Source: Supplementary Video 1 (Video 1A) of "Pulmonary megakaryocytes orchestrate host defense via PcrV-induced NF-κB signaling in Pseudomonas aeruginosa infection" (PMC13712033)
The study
The authors infect mouse lungs with the bacterium Pseudomonas aeruginosa and study how megakaryocytes residing in the lung, cells best known for making platelets, respond to the infection.

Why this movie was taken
To watch lung megakaryocytes and bacteria together, live, in vitro. Megakaryocytes were purified from mouse lung by flow sorting (large, CD41-positive cells) and labelled with SiR-Actin, a live dye for actin (red). The bacteria express GFP (green). Single panel, fluorescence confocal imaging, both colours overlaid. The printed clock runs from about 0 to 8 min 10 s over 100 frames, so about 4.9 s per frame on average; it shows two times per frame, whose difference is not explained. Scale bar 20 µm. The bacterial strain, bacterial dose, time of mixing and whether the donor mice had been infected are not stated for this movie.

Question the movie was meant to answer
How do the megakaryocytes and the bacteria behave towards each other over these minutes, if they interact at all?

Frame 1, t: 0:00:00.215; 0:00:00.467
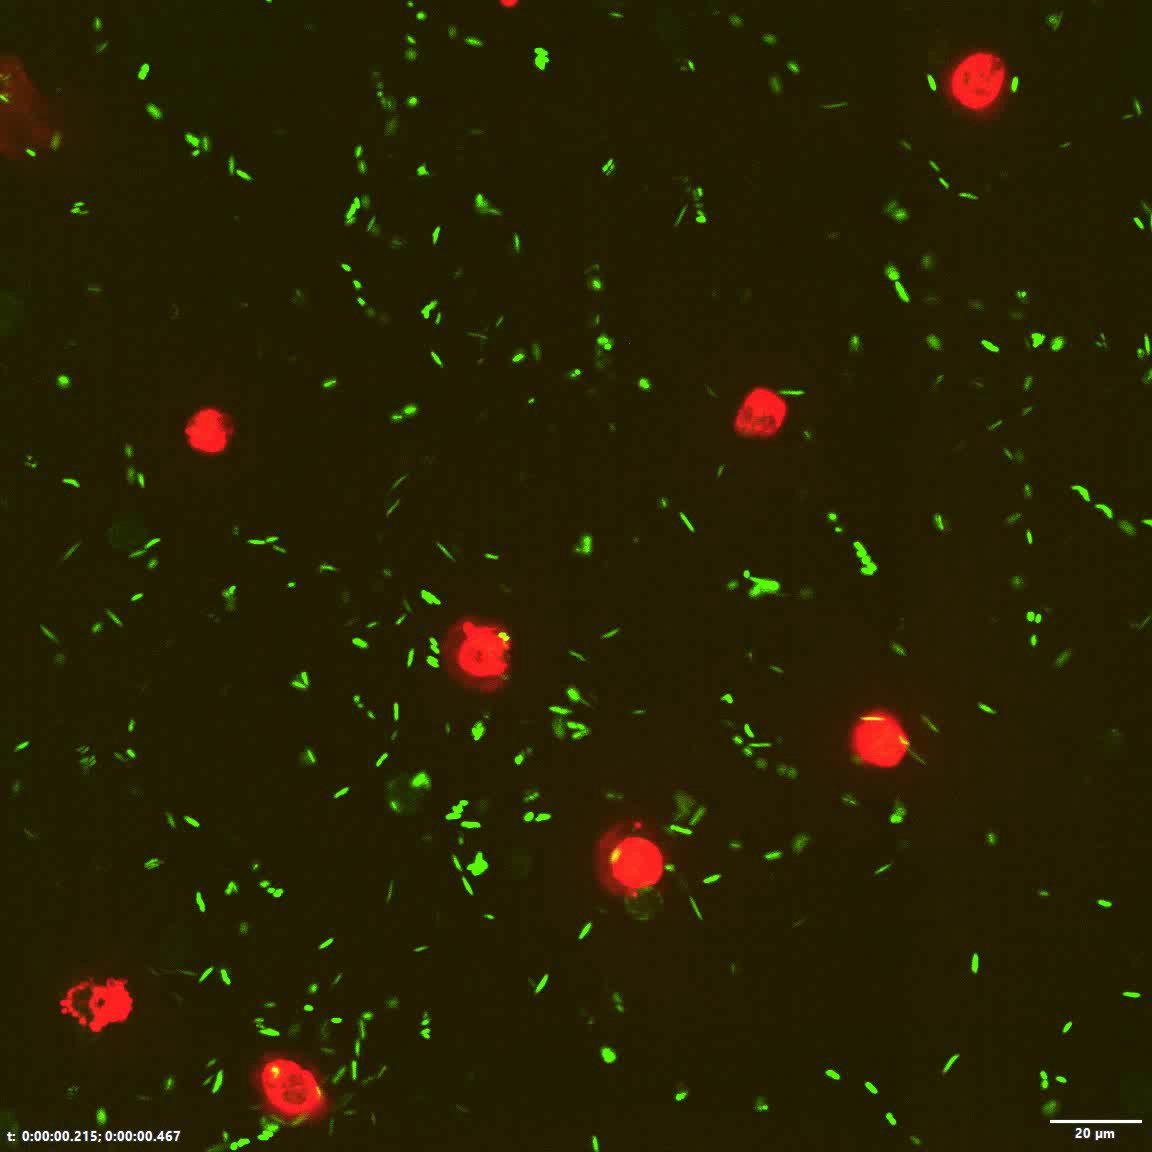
These lung megakaryocytes share a dish with *Pseudomonas aeruginosa*, so the movie can test whether a platelet-producing cell also deals directly with bacteria. Megakaryocytes build platelets by remodelling membrane and cortical actin. In other work, lung megakaryocytes are smaller and more immune-like than those in marrow, and can take up particles and present antigen. Actin would drive any capture, by ruffling or forming phagocytic cups. *Pseudomonas*, for its part, can swim with a polar flagellum, attach by pili and, in many strains, inject toxins that disrupt host actin.

At the start, the megakaryocytes are scattered and mostly rounded, about 10–14 µm across, as expected for cells recently sorted into suspension and not yet spread. Their states already differ: most are compact with strong SiR-Actin signal, two have a dimmer rim around a bright body, and one at the lower left has a ragged, beaded actin border around dark spaces, which could be protrusions, blebs or early damage. GFP rods, single or in small clusters, greatly outnumber them. Several rods touch or overlap megakaryocytes, so contact has begun, but one optical view cannot separate attachment from uptake. Most bacteria remain free, with no obvious general gathering around the cells.

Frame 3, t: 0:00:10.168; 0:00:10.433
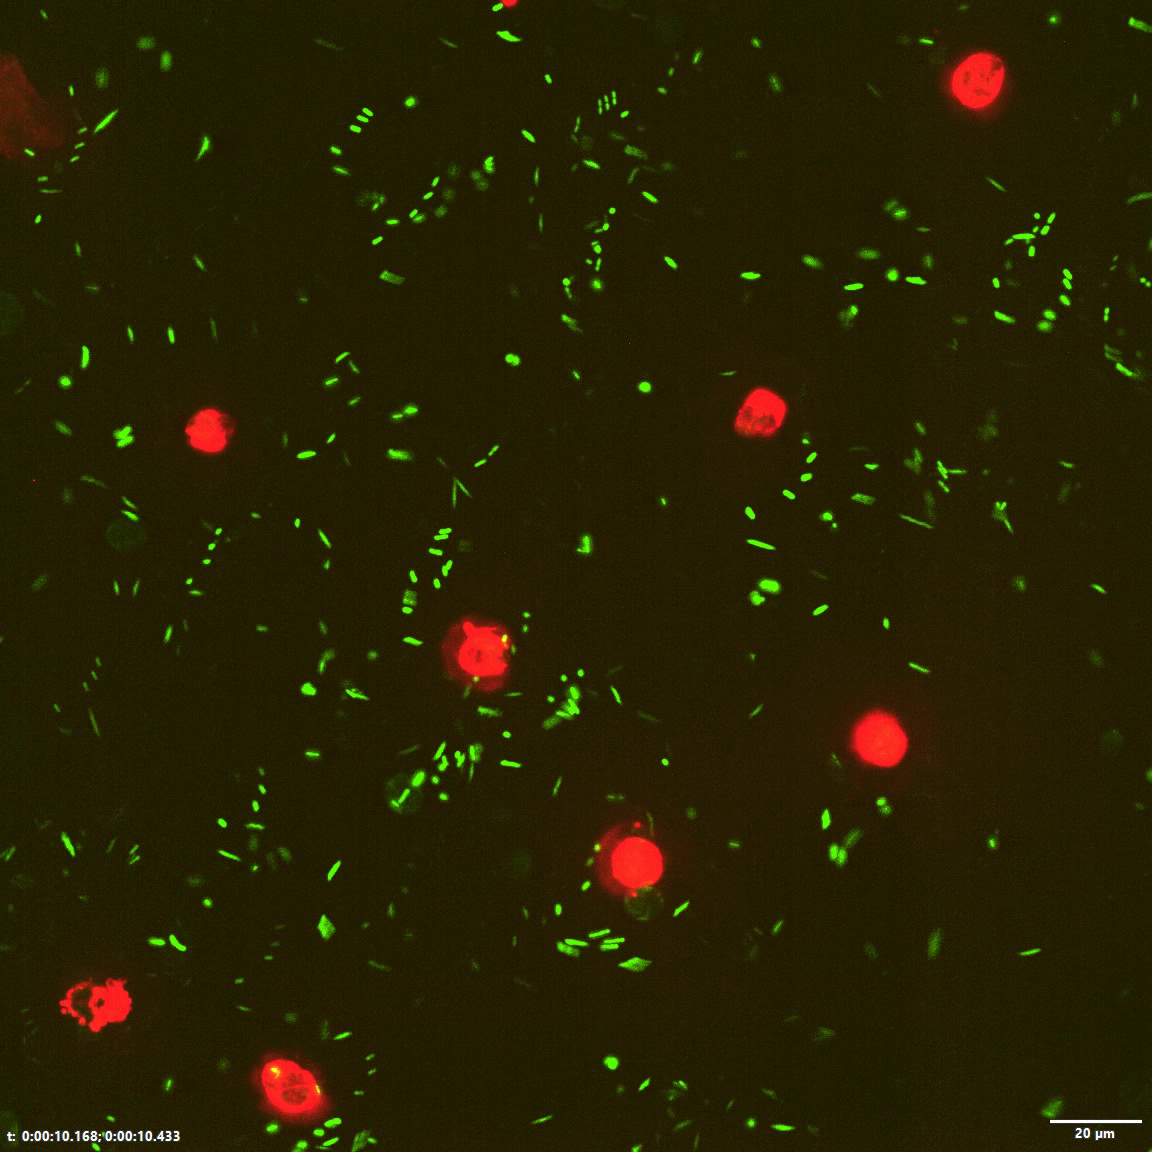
The bacteria are on the move, and most of their contacts with megakaryocytes are brief encounters. Within 10 s nearly all the free rods have changed position, while a few stay fixed, probably stuck to the dish. Many rods now lie in evenly spaced, often curved strings. These are probably single bacteria caught several times within one composite image, so my earlier impression of clusters and of bacterial number may be inflated. *Pseudomonas* is known to swim at tens of µm/s, but most strings advance only about 3 µm per step, and the loose rods as a group shift weakly the same way. Slow drift of the medium may therefore carry many of them, with some swimming on top.

The rods overlapping the rightmost of the lower megakaryocytes are gone, as is the one on the rimmed cell below centre; a rod over the upper-right cell came and went. By contrast, GFP spots persist at the edge of the central megakaryocyte and at two sites on the bottom cell, suggesting firm adhesion or earlier uptake. The megakaryocytes neither move nor visibly remodel actin, so encounters currently depend on how the bacteria travel.

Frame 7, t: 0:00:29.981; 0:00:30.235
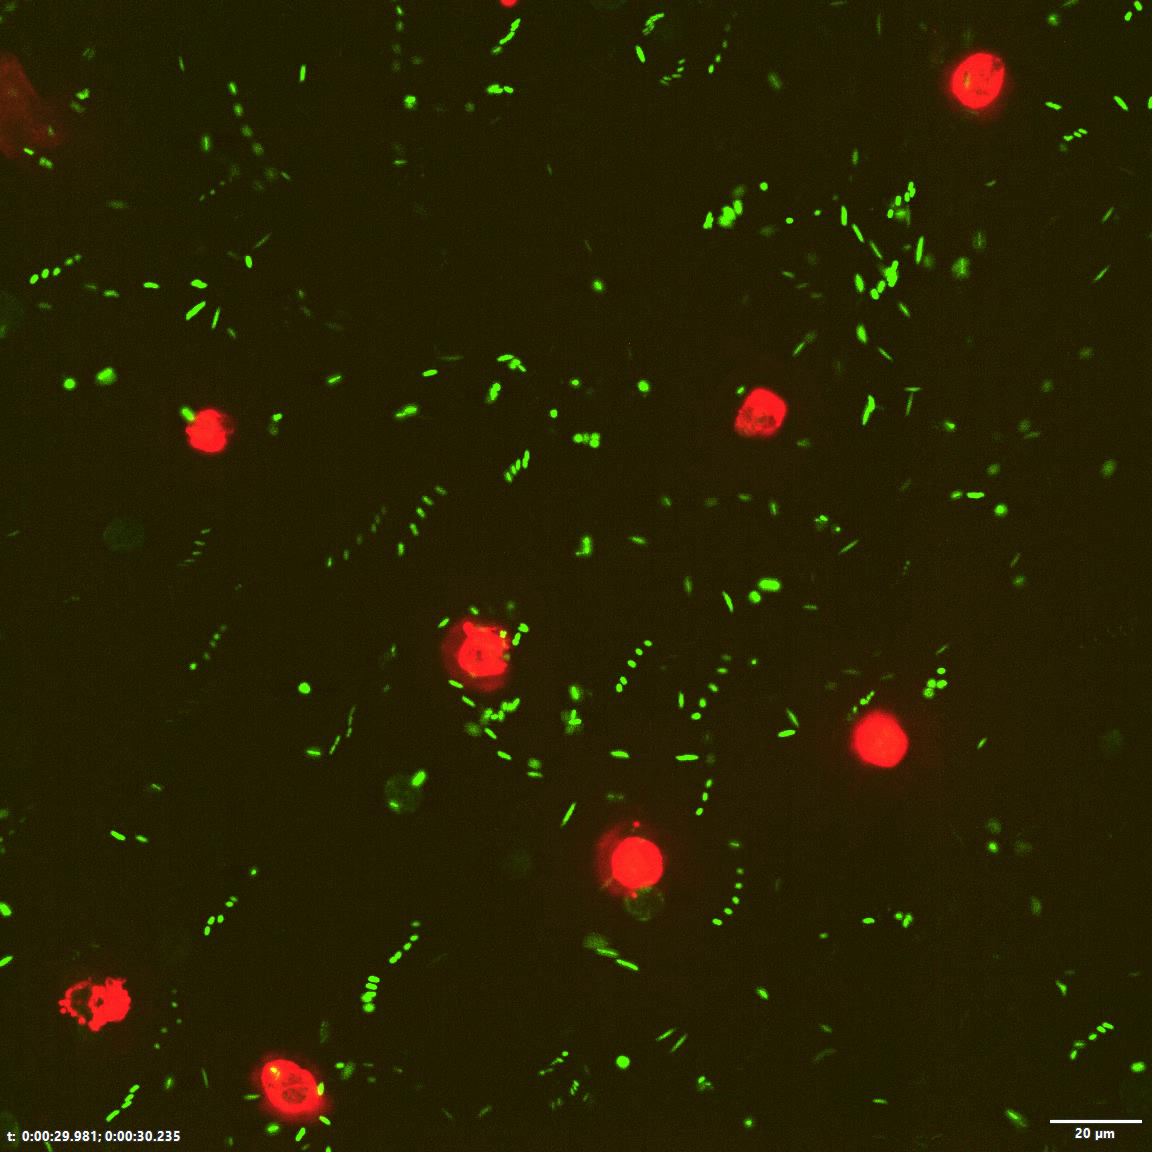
A few passing bacteria are now turning collisions into lasting contacts. On the left megakaryocyte, GFP appears at the upper edge by about 15 s and stays there through 30 s, whereas a rod on the upper-right cell is present at 25 s and gone by 30 s. The first probably marks adhesion, perhaps through pili or the flagellum: after one or two shape changes, a rod about 4 µm long stands end-on, with its centre still about 1 µm outside the actin edge. The second is another brief collision. The older GFP spots on the central and bottom cells also hold their places.

The loose rods share a slow drift of roughly 1-1.5 µm/s, and neighbouring strings slant alike, so liquid movement as well as swimming brings the partners together. SiR-Actin shows no new cup or ruffle at the new contact, and uptake is not shown. Rods ring much of the central megakaryocyte at 30 s, but most were absent 5 s earlier, so passing rods explain this better than gathering. Rods also remain on a faint, actin-poor round body nearby, suggesting that holding bacteria may not require strong host actin.

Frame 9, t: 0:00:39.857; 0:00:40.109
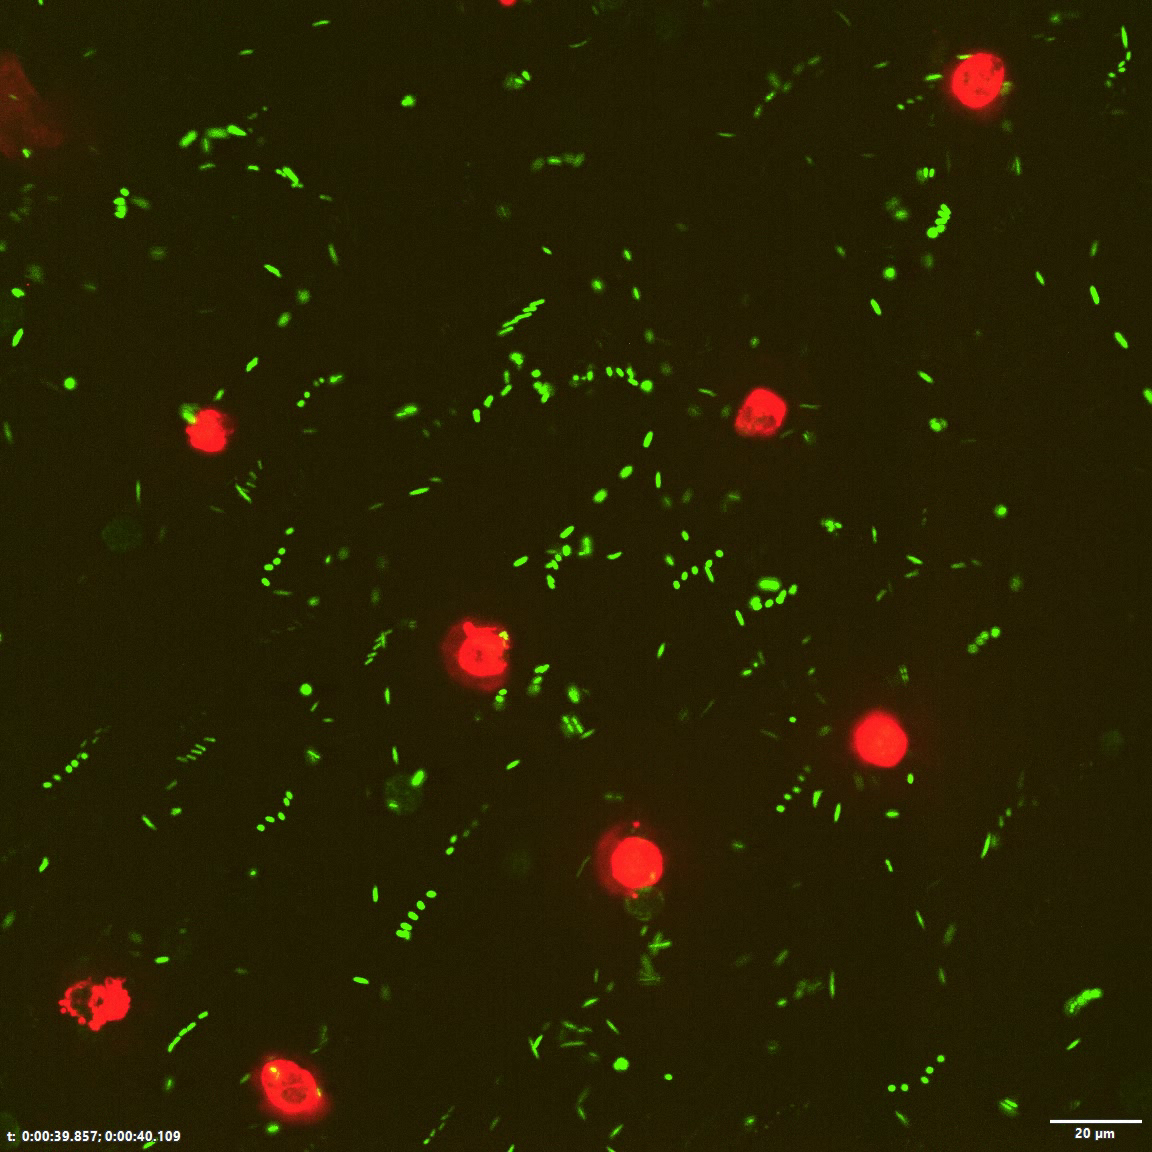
The megakaryocytes keep being sampled by passing bacteria, and most still leave within seconds. The rods that ringed the central megakaryocyte have largely dispersed by 35 s, which strengthens the case for passing traffic over recruitment. The rightmost of the lower megakaryocytes is touched at its top at 35 s and is free there by 40 s. The rimmed cell below centre likewise loses a GFP spot from its upper edge, while a fainter one shows lower down at 40 s. That could be a second visitor or the same rod moved along the surface.

The left megakaryocyte still holds its bacterium after about 25 s. A dimmer patch now lies beside the bright rod at the cell edge, so the tethered rod may be pivoting or another may have joined it; most of the rod still lies outside the actin edge. Spots on the central and bottom cells also persist. SiR-Actin shows no clear cup or ruffle, but the signal over the cell bodies is near the top of the display range, so a small local actin gain there could be missed.

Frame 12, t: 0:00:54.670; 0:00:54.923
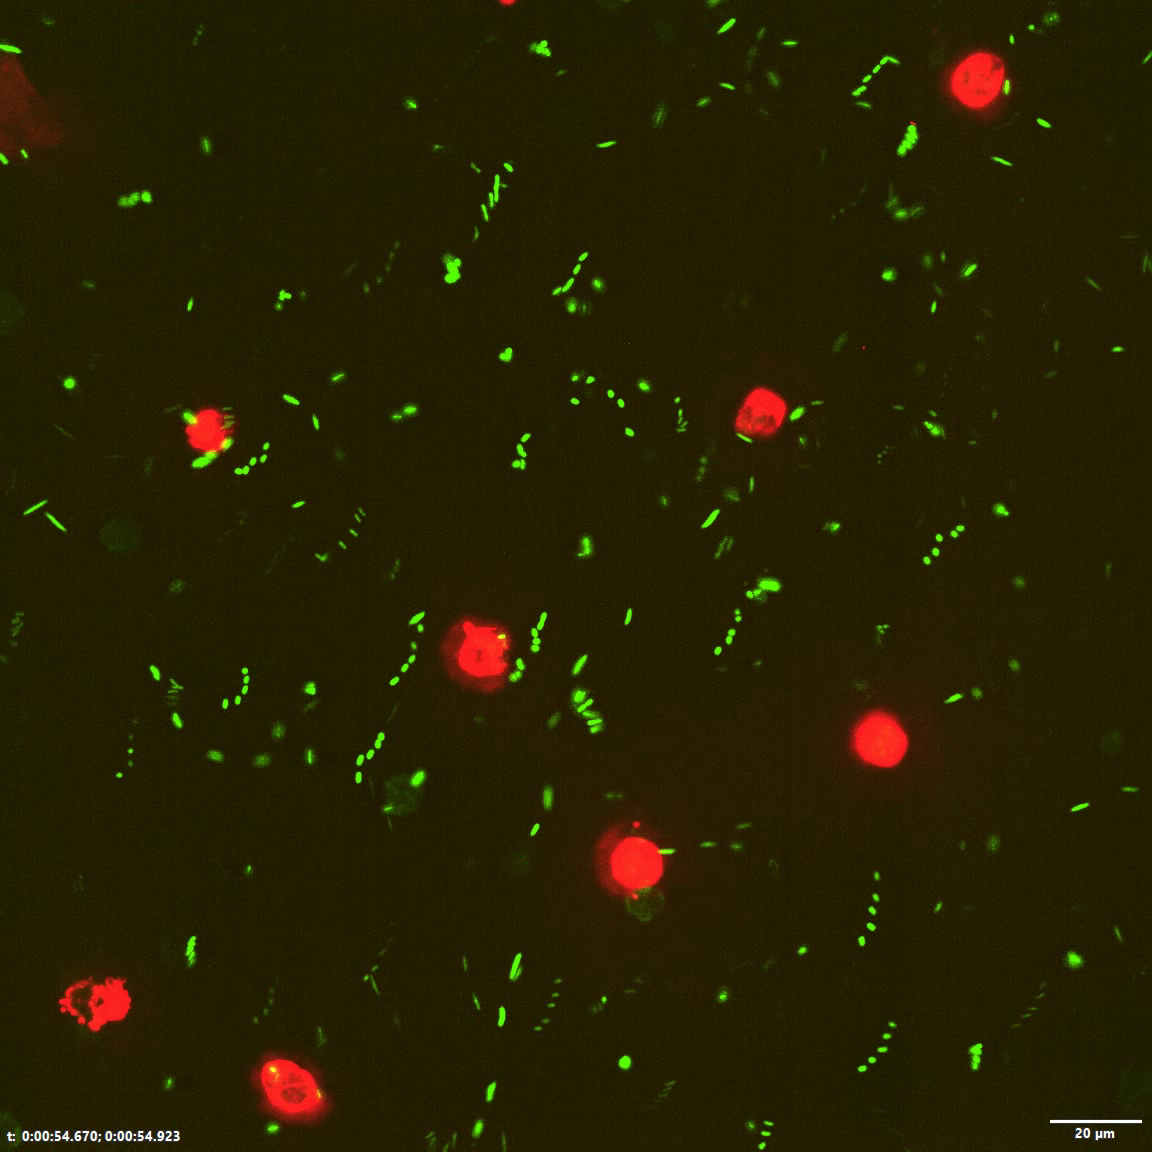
The left megakaryocyte's resident bacterium is settling inward. Between 40 and 45 s the rod shifts about 0.7 µm toward the cell, and the share of it overlapping SiR-Actin rises from roughly a quarter to a half, then holds through 55 s. Partial engulfment would do this, but a rod tipping onto the surface would look similar. More rods lie along the lower edge at 55 s, though these have only just arrived, and chance encounters at this density explain them well.

The central cell's upper-right GFP has also steadied. It changed shape from image to image, often with two lobes, until about 45 s, and has been one compact, fixed spot since 50 s. A bacterium that was still mobile there may now be pinned, or a partner may have left. It lies beside an actin-poor notch that was already there, so uptake remains unproven.

Most other contacts still turn over within seconds. A rod on the side of the rightmost lower megakaryocyte at 50 s is gone by 55 s, and the rimmed cell below centre now has a rod end-on at its edge, which fits either a chance collision or polar attachment. SiR-Actin shows no new cup.

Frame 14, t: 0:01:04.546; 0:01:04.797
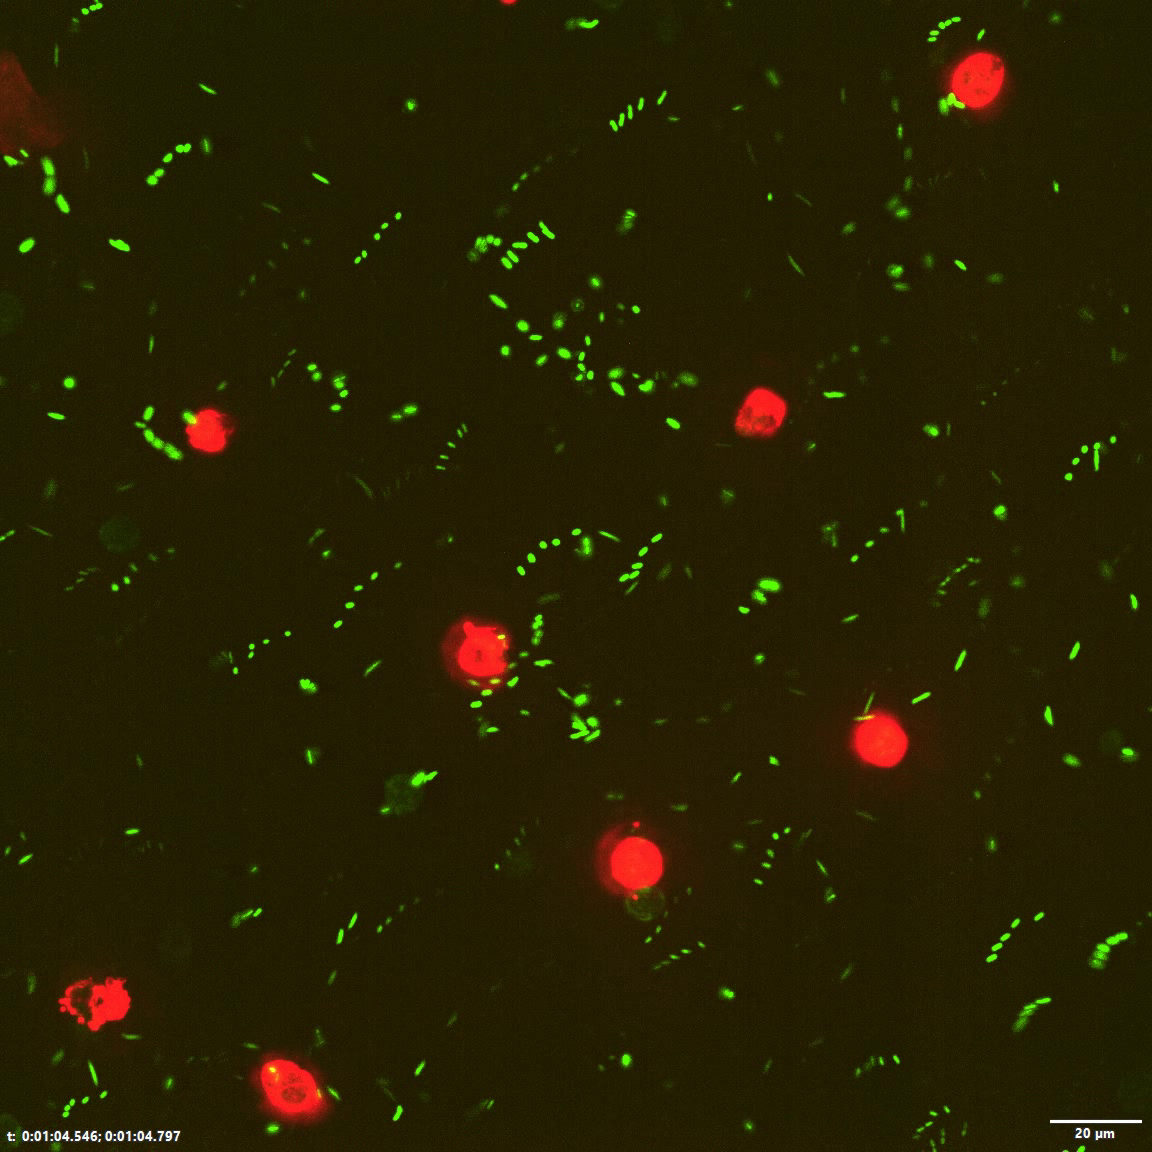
The bacteria that had just reached the left megakaryocyte have mostly left, so the cell is not trapping newcomers. By 65 s its lower edge is clear and a curved string of rods lies just outside it, while the spot at its upper edge has now held for about 50 s. Two rods on one cell can therefore have opposite fates, which suggests that stable attachment depends on how a bacterium engages the surface, perhaps through pili, rather than on proximity alone.

Elsewhere contacts keep turning over: the end-on rod on the rimmed cell is gone by 60 s, which favours a collision over polar attachment, and new rods touch the top of the rightmost lower cell. A small group now meets the upper-right cell's lower-left edge, too recently to call adhesion. The densest loose group of bacteria lies away from any megakaryocyte, arguing against strong attraction. Older spots on the central and bottom cells persist, and SiR-Actin still shows no clear remodelling.

